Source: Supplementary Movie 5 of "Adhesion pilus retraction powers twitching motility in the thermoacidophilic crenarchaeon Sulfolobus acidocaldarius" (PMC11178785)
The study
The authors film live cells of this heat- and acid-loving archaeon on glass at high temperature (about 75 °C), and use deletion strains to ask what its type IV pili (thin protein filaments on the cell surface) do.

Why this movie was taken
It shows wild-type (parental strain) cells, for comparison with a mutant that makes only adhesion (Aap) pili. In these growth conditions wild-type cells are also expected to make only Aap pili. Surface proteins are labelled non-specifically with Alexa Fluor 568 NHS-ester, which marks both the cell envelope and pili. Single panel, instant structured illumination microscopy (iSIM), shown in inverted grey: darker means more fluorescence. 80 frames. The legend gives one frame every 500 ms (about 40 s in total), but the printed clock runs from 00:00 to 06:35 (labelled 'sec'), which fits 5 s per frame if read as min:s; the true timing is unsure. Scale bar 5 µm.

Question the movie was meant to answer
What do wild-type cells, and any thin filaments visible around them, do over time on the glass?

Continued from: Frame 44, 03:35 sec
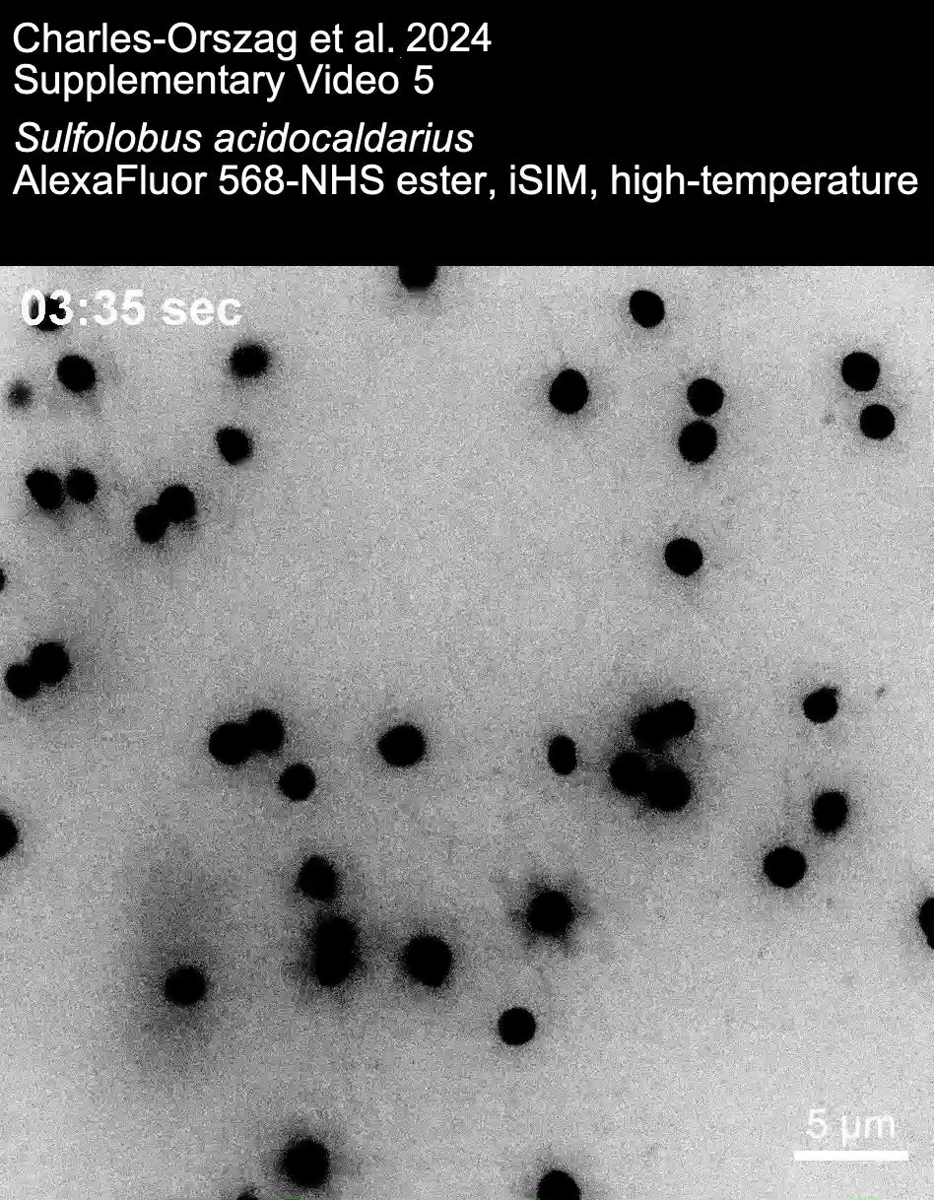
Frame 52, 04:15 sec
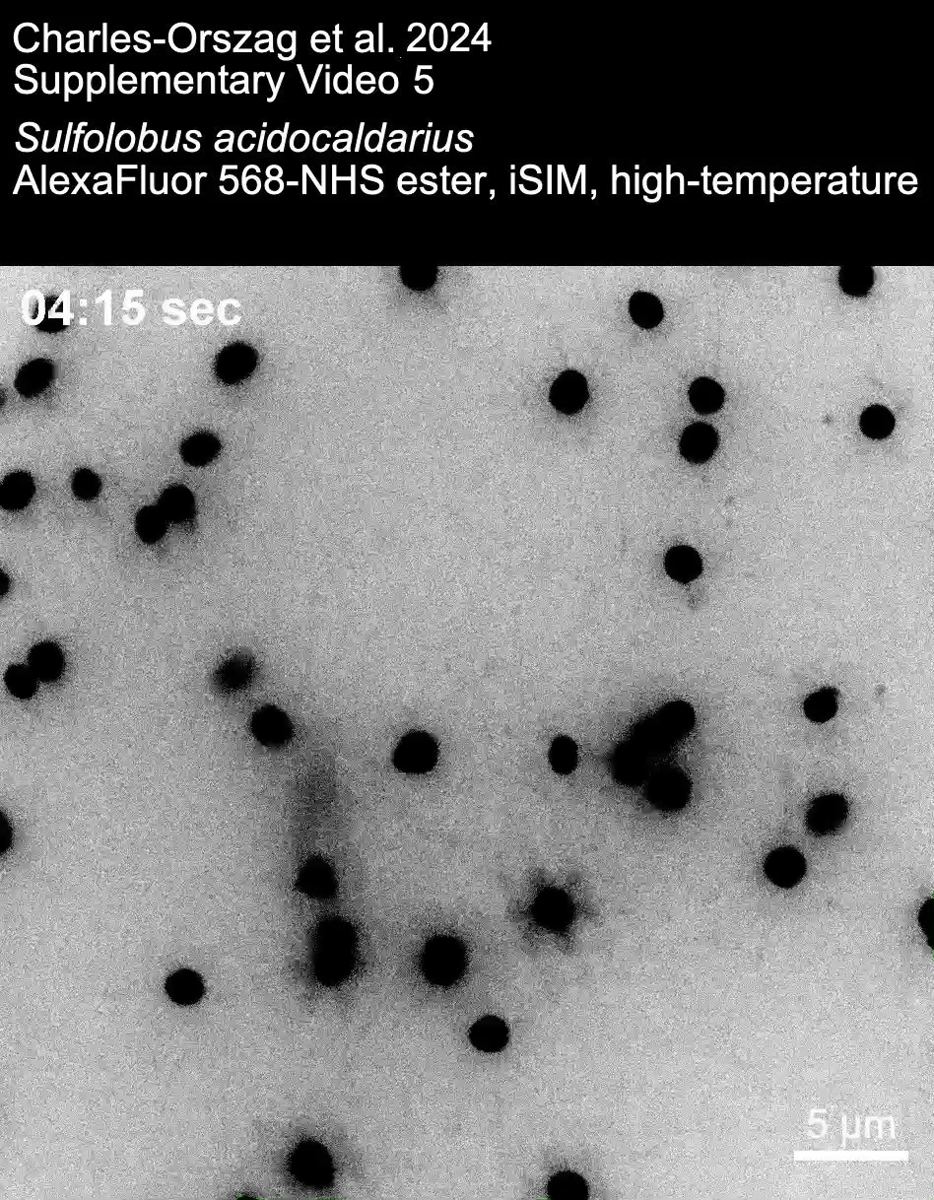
Wild-type cells are still trading attachment for release, and one long excursion now looks more like liquid transport than pilus-driven crawling. The small cell under the central pair slips nearly 2 µm into the neighbouring gap by 03:40. It then crosses open glass, probably as the blurred cell seen there, at about 3-4 µm and later 6 µm per 5 s on the clock, and is out of view by 04:05. Speeding up after release weakens the earlier suggestion that serial pilus shortening drove its 13 µm run.

Attached cells move differently. In the upper right, one cell leaves its partner in two moves, about 1 µm and then 4 µm, with a hold between, and holds again; pilus shortening or tether switching could do this. Two lone cells fixed until now also shift: the one with the curved process by 0.3 µm along it at 04:10, and another by about 1.2 µm across the drift axis at 04:15. The row's middle cell swings about 1.5 µm and mostly returns.

By 04:15 one member of the central pair is 3 µm away and blurred, either lifted or caught moving. Several upper-left cells shift the same way while a pair there holds, so drag on loose tethers is possible. The spiky cell stays, its projections clear, but no filament visibly shortens.

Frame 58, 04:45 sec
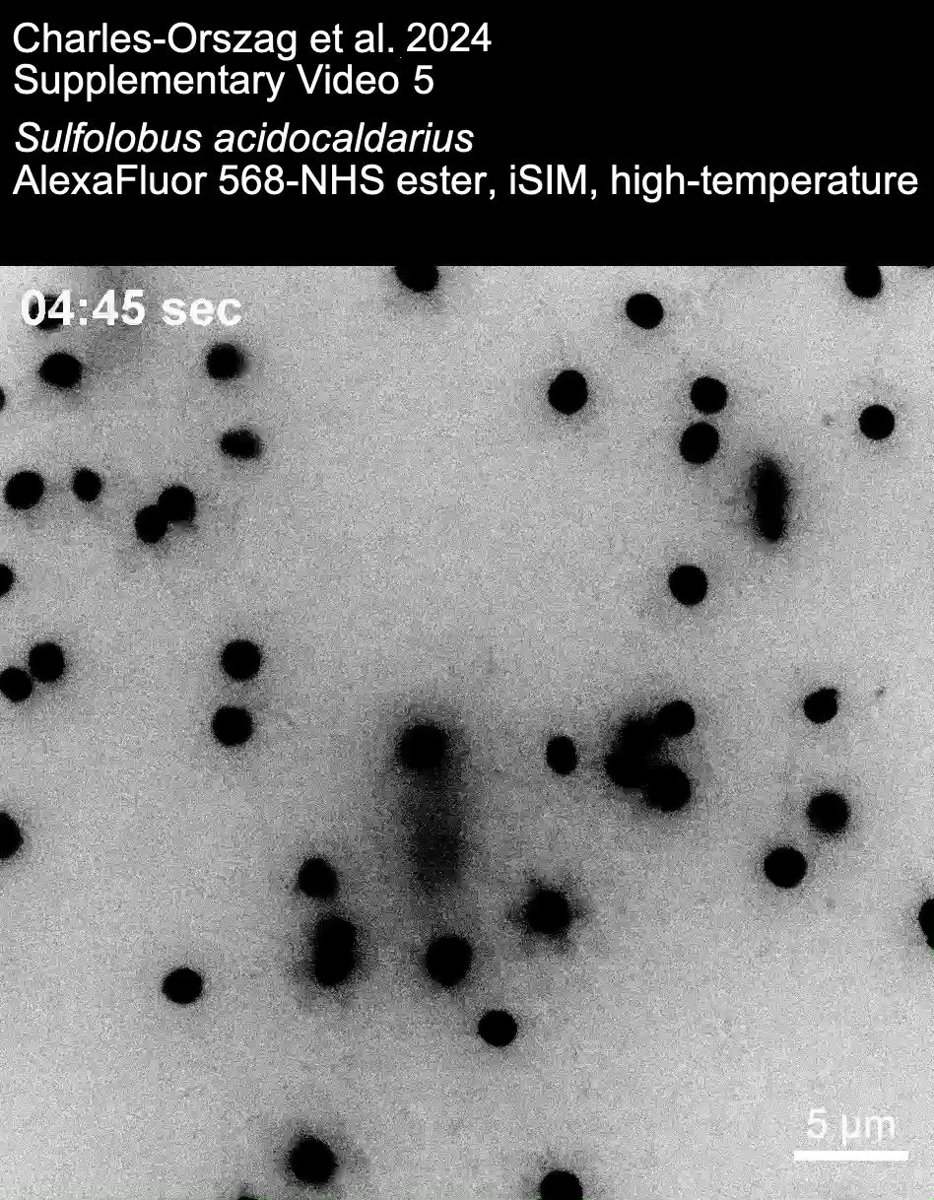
Wild-type cells are re-gripping the glass, and one long-fixed cell starts to move along its own filament. The isolated cell with the curved process had shifted only 0.3 µm since the start; between 04:35 and 04:45 it moves about 1 µm along the line of that process. The process had kept a fixed far end about 2.3 µm from the cell's first position, and it fades as the move begins. An unattached cell passing about 5 µm away goes the opposite way, so drag does not explain the move. Shortening of a pilus fixed at its tip fits, although recoil of a stretched tether could too, and the filament itself is too faint to follow.

The blurred member of the central pair is sharp by 04:20 and then stays put. Its former partner moves about 1.3 µm in one step by 04:30, then holds beneath it.

The passing cell, stretched along its path by motion, crosses about 26 µm between 04:30 and 04:45, and anchored cells beside its track stay attached. Across this axis, the former partner and a cell in the upper-left group (about 1 µm by 04:40) step in opposite directions. The spiky cell keeps its projections, and a faint wisp reappears between the row's small cell and the right-hand cluster without visibly shortening.

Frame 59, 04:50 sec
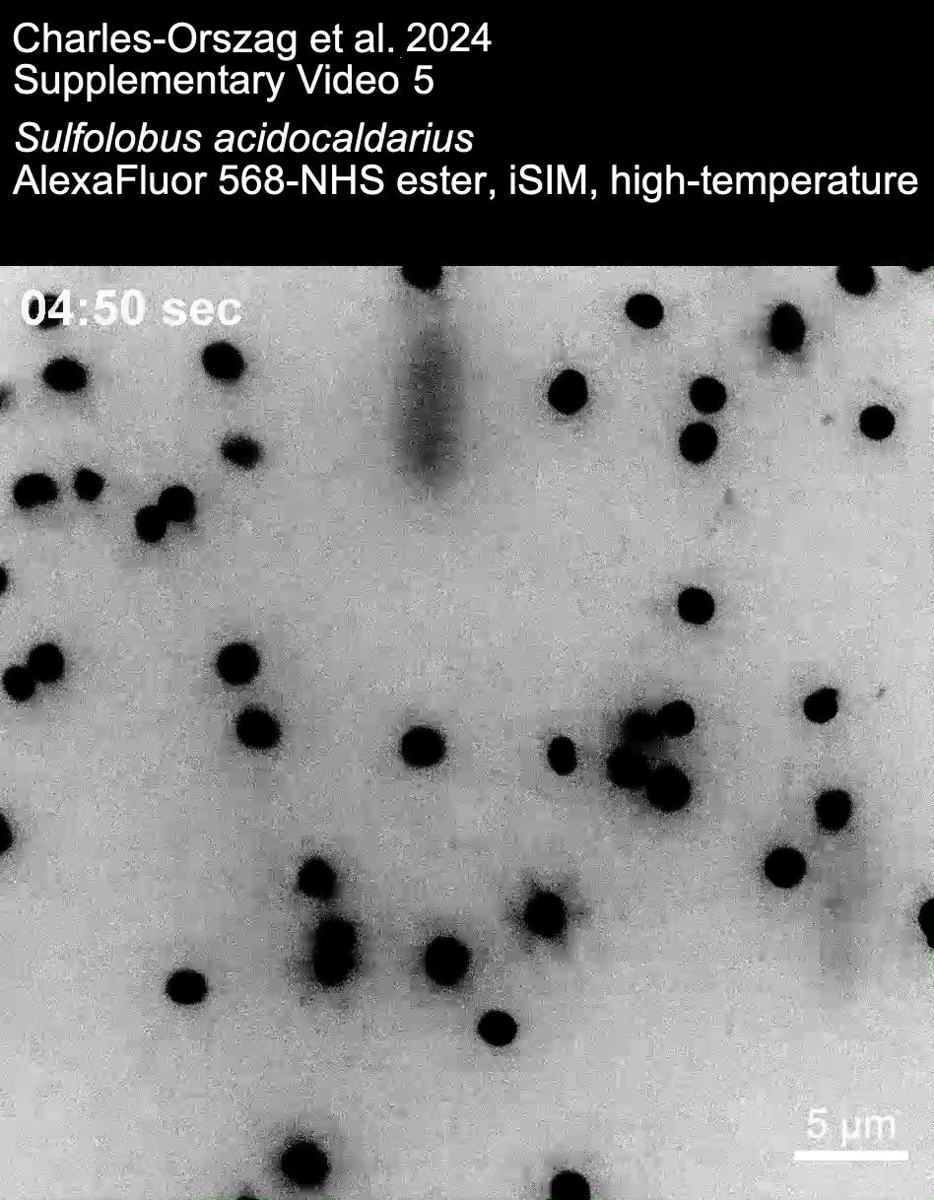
Attached wild-type cells keep making short moves that do not follow the free cells around them. The cell with the curved process moves about 1 µm further along it, while the unattached cell nearby travels about 7.5 µm the opposite way. Its centre is now about 2.3 µm from where it sat at the start, on the spot where the far end of the process used to lie, and no process is visible. A pilus anchored at its tip and shortening would put the cell exactly there. Elastic recoil remains possible, and the cell may simply cover what is left of the filament.

Near the upper-left group, the lower member of the re-gripped pair slides about 1.2 µm sideways, across the drift axis, while its partner barely moves. A shared current would not easily produce both moves.

The free cell now looks rounder, so it probably slowed during the exposure, though it has not shown that it attached. A second blurred cell, previously beside the row's left cell, is probably the long smear about 18 µm further along the same axis. The row cell it passed stays anchored and sharpens. The spiky cell keeps its projections, and the faint wisp near the right-hand cluster shows no clear shortening.

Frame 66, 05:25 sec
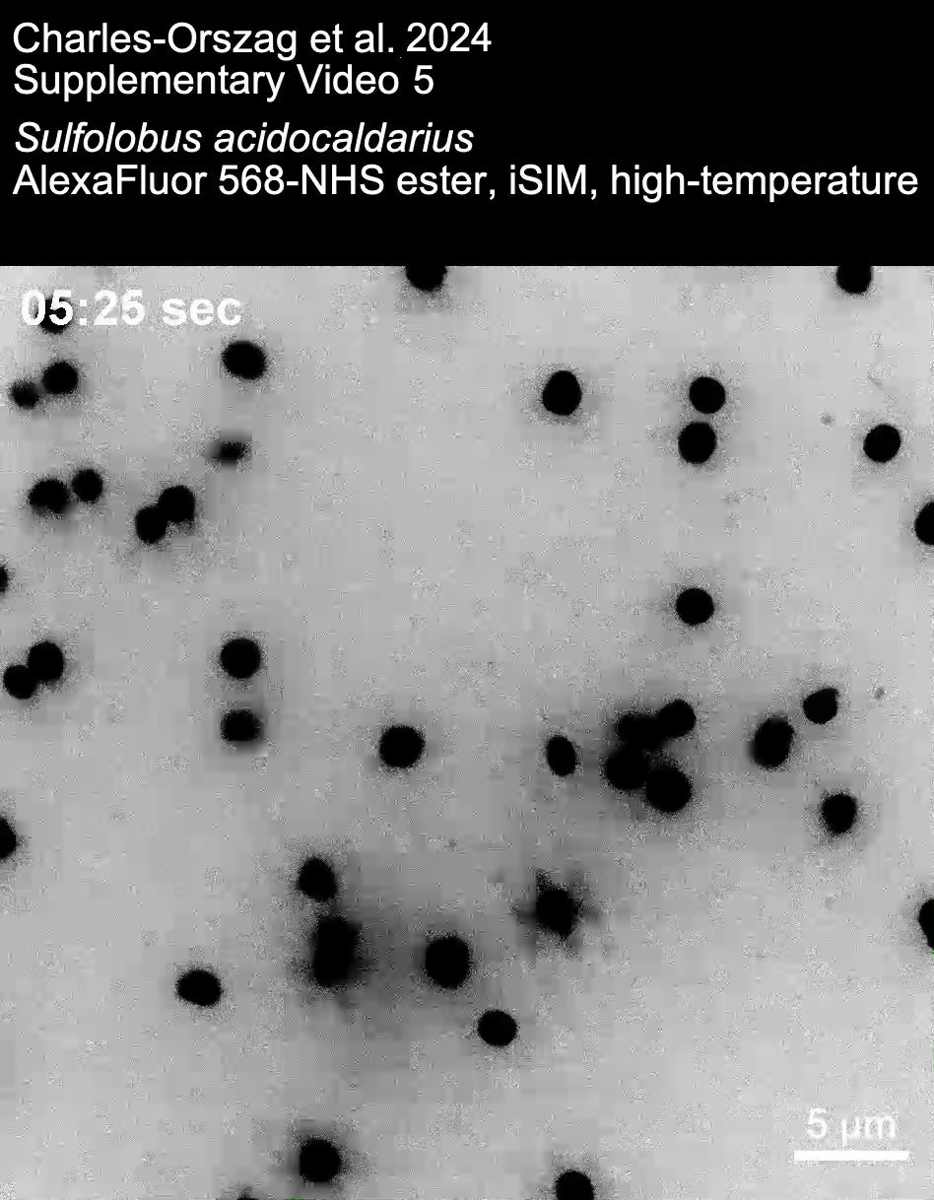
Wild-type cells show both sudden loss and a clear hold-then-run. A cell near the top, almost fixed since the start, is elongated at 05:10 and gone by 05:15. A cell on the right stays put until 05:15, moves about 2 µm to touch its neighbour by 05:20, then passes it and travels another 3.5 µm or so by 05:25. It is now elongated toward the next cell, probably blurred by motion. The neighbour barely shifts. Pilus shortening could start this, but release followed by drift could too, and no pilus is seen pulling.

The isolated cell with the straight process keeps its place to within about 0.3 µm while that process fades between 04:55 and 05:10. Here the filament probably detached, lifted or shortened without moving the cell. In the upper right, the cell left behind by its partner shifts about 1 µm by 05:00, against the free-cell direction, and thin streaks remain on the glass where the two had been.

The lower member of the re-gripped pair swings under its partner, out, and under again, so its sideways slide was probably rocking on a tether. The left cell of the central row also swings by about 1 µm.

The rounded free cell has left the field by 04:55. A blurred cell beside the spiky cell at 05:00 soon goes without dislodging it.

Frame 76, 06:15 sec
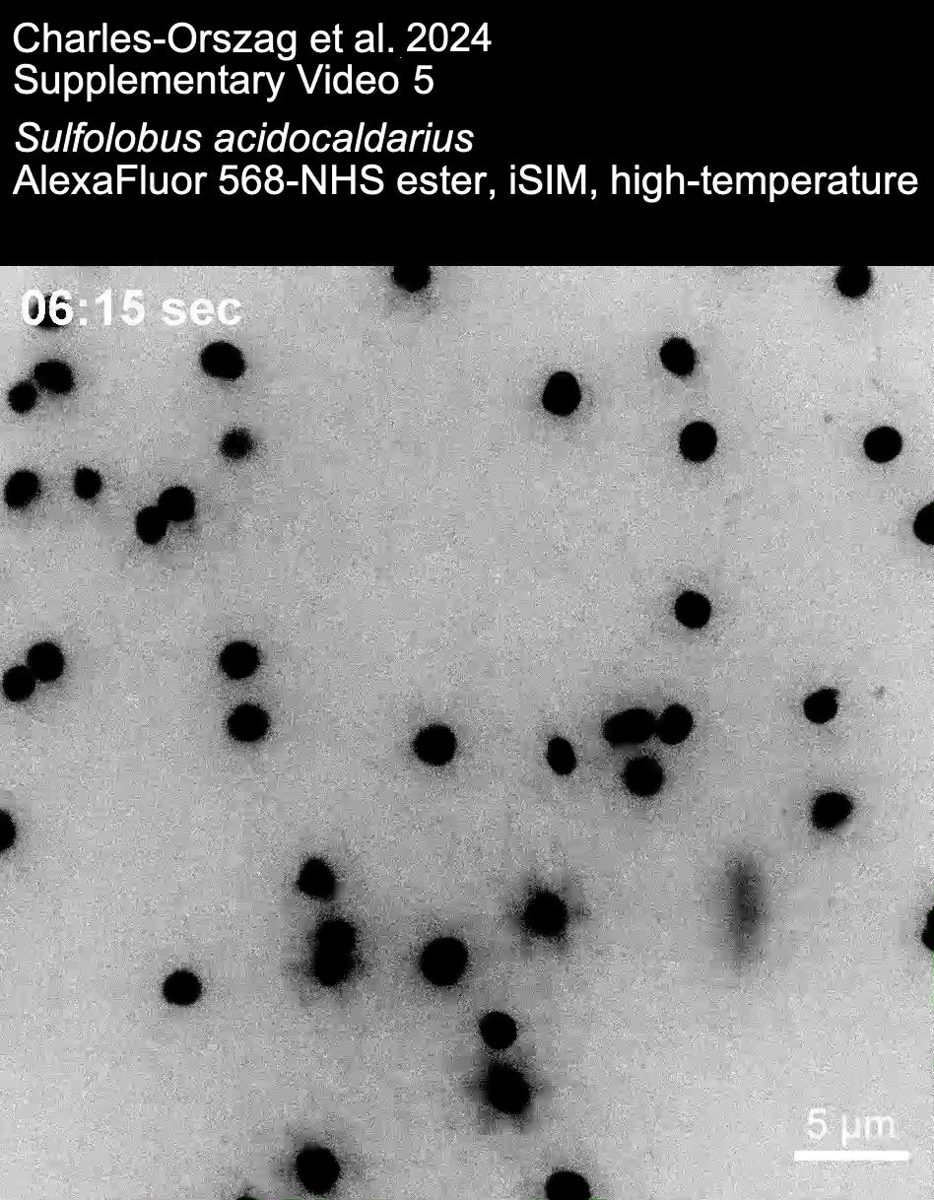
The wild-type runner loses its grip and is carried away. After rocking beside the next cell, it moves about 3 µm past it by 05:50, then about 3, 4.5 and 6 µm in successive frames, blurring as it speeds up to the pace of free cells, and disappears beyond the remaining upper-right pair. This ending weakens my suggestion that pilus shortening drove its run; release and drift now fit at least as well.

As the blurred cell passes the pair, overlapping its upper member at 06:05, that member starts shifting, and by 06:15 it lies about 2 µm from its first position, with its partner still in place. A collision or a tug through tangled pili is the likeliest trigger, though its own pilus shortening could contribute.

The central cluster loses one of its four cells between 05:55 and 06:00, and a smear leads away from it, while the row's left cell moves about 1.5 µm and roughly keeps its new position. In the upper left, no cell is lost: one swings partly beyond the edge of view at 05:50 and back, and another is blurred from 06:00, as if lifting from the glass on a tether. A fuzzy newcomer touches a lone cell by 06:15. The spiky cell keeps its projections; none visibly shortens.

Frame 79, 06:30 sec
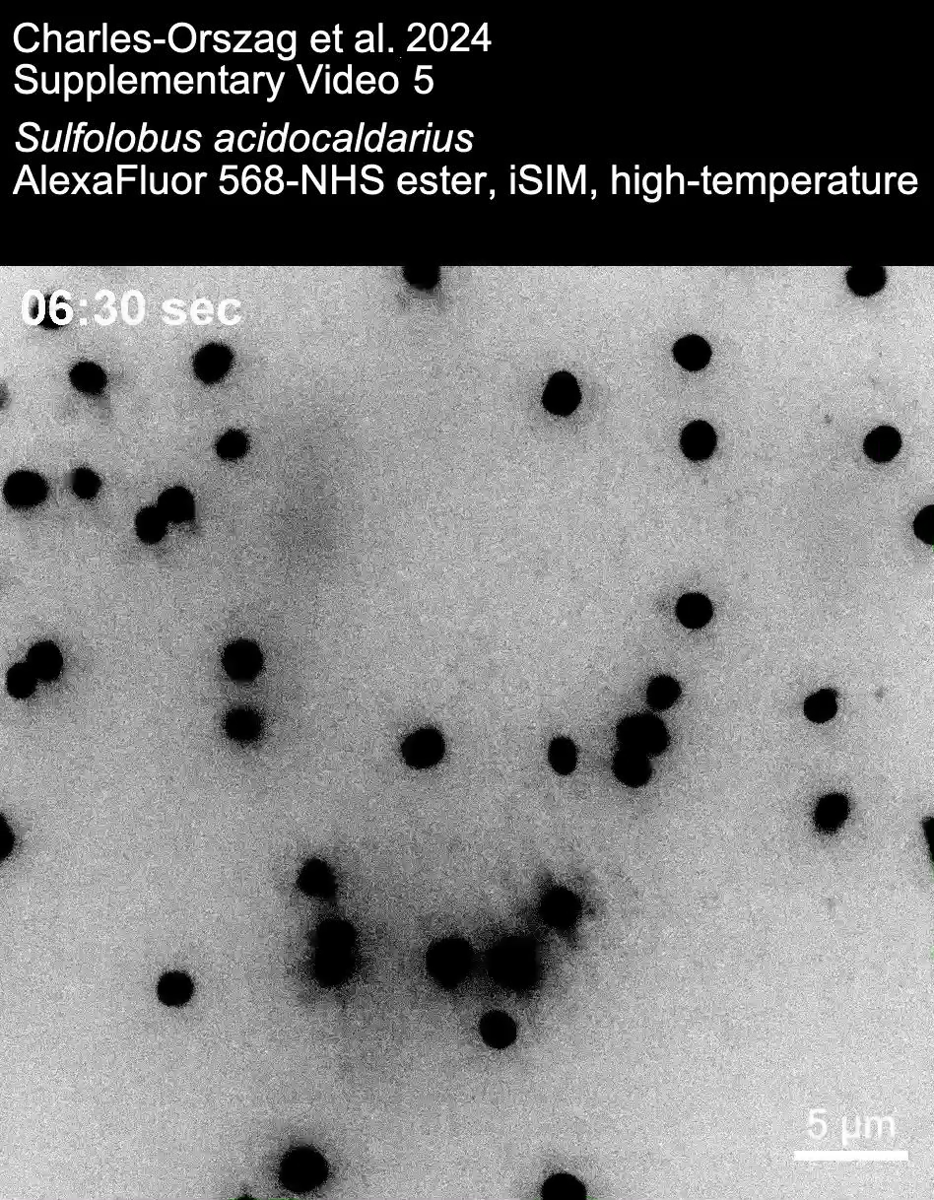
Wild-type cells pull apart, squeeze past one another and re-grip right to the end, while others hold firm. The fuzzy newcomer slides over or around the lone cell it had touched, overlapping it at 06:25. By 06:30 it is about 5.5 µm from its start, wedged between two other cells, while the lone cell has not moved. Most of that distance comes in the last step, along the free-cell axis, so release and drift fit as well as pilus shortening.

An upper-left pair separates across that axis, its members moving about 1-1.5 µm in opposite directions. A shared current would not readily do this; opposing pilus pulls could, as could recoil from a broken tether.

In the central cluster, the right member moves nearly 2 µm by 06:20, then holds. A blurred cell sweeps by at the same time, so a collision or tug may have dislodged it before other tethers caught. The upper-right pair's moving member drifts back about 0.6 µm, as if still tethered. No filament visibly shortens, so Aap retraction remains plausible but unproven here.

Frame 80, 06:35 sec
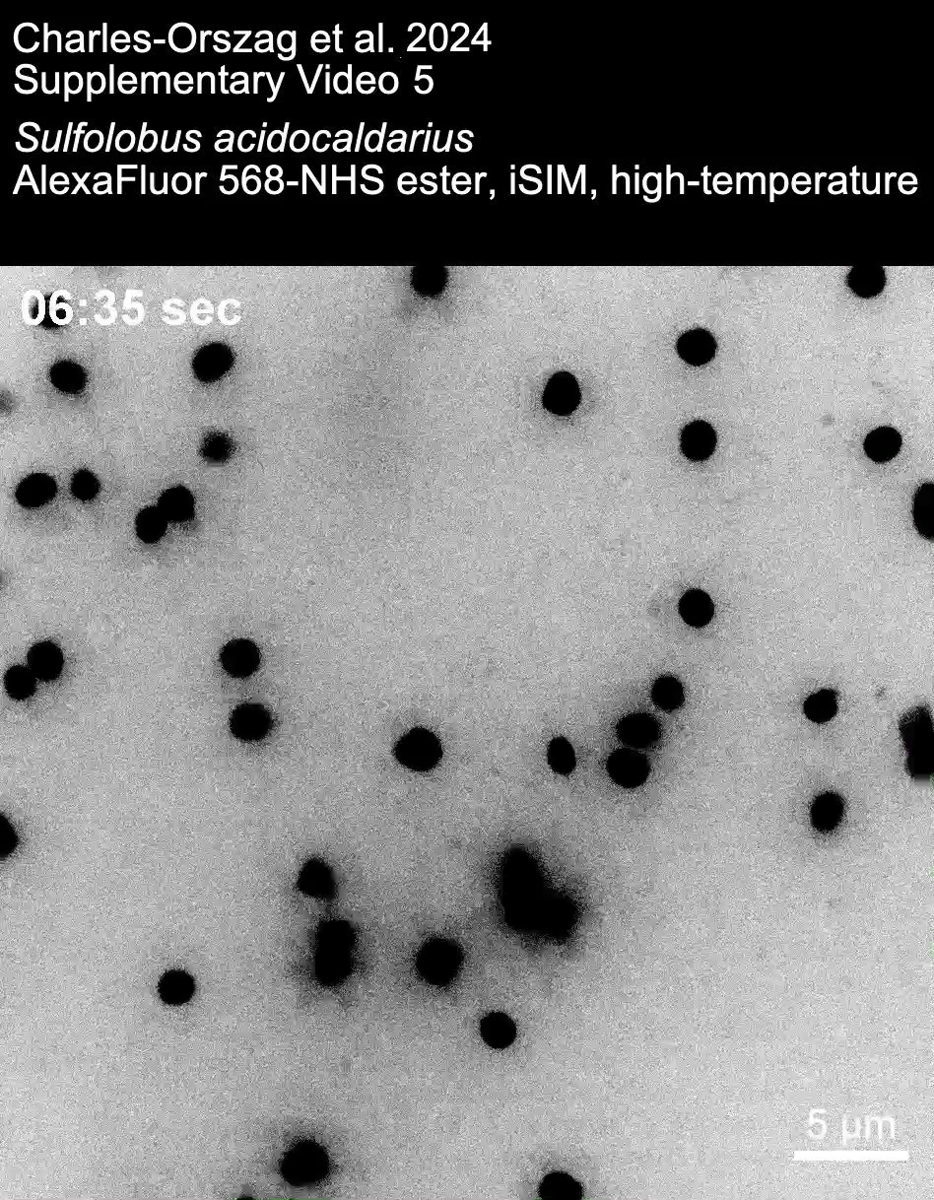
Wild-type cells are still swapping holds in the last frame, and the biggest moves again look at least partly carried by liquid. The fuzzy newcomer probably leaves its wedged position and ends about 3.5 µm away, elongated along its path and pressed against another neighbour, while the neighbour below stays put. At the right edge, a stretched cell, possibly the one just below it at 06:30, has moved about 4 µm the same way. Because both shifts share a direction, release and drift explain them as readily as pilus shortening.

Smaller moves are harder to assign to a current. In the upper left, two cells shift about 0.8 µm one way and a third about 0.5 µm the opposite way, while the cells between them hold. Tethers pulling, slackening or recoiling independently could do this.

No resolved filament shortens here. The movie shows reversible anchoring and mobility in wild-type cells, but cannot establish that Aap pili power it.

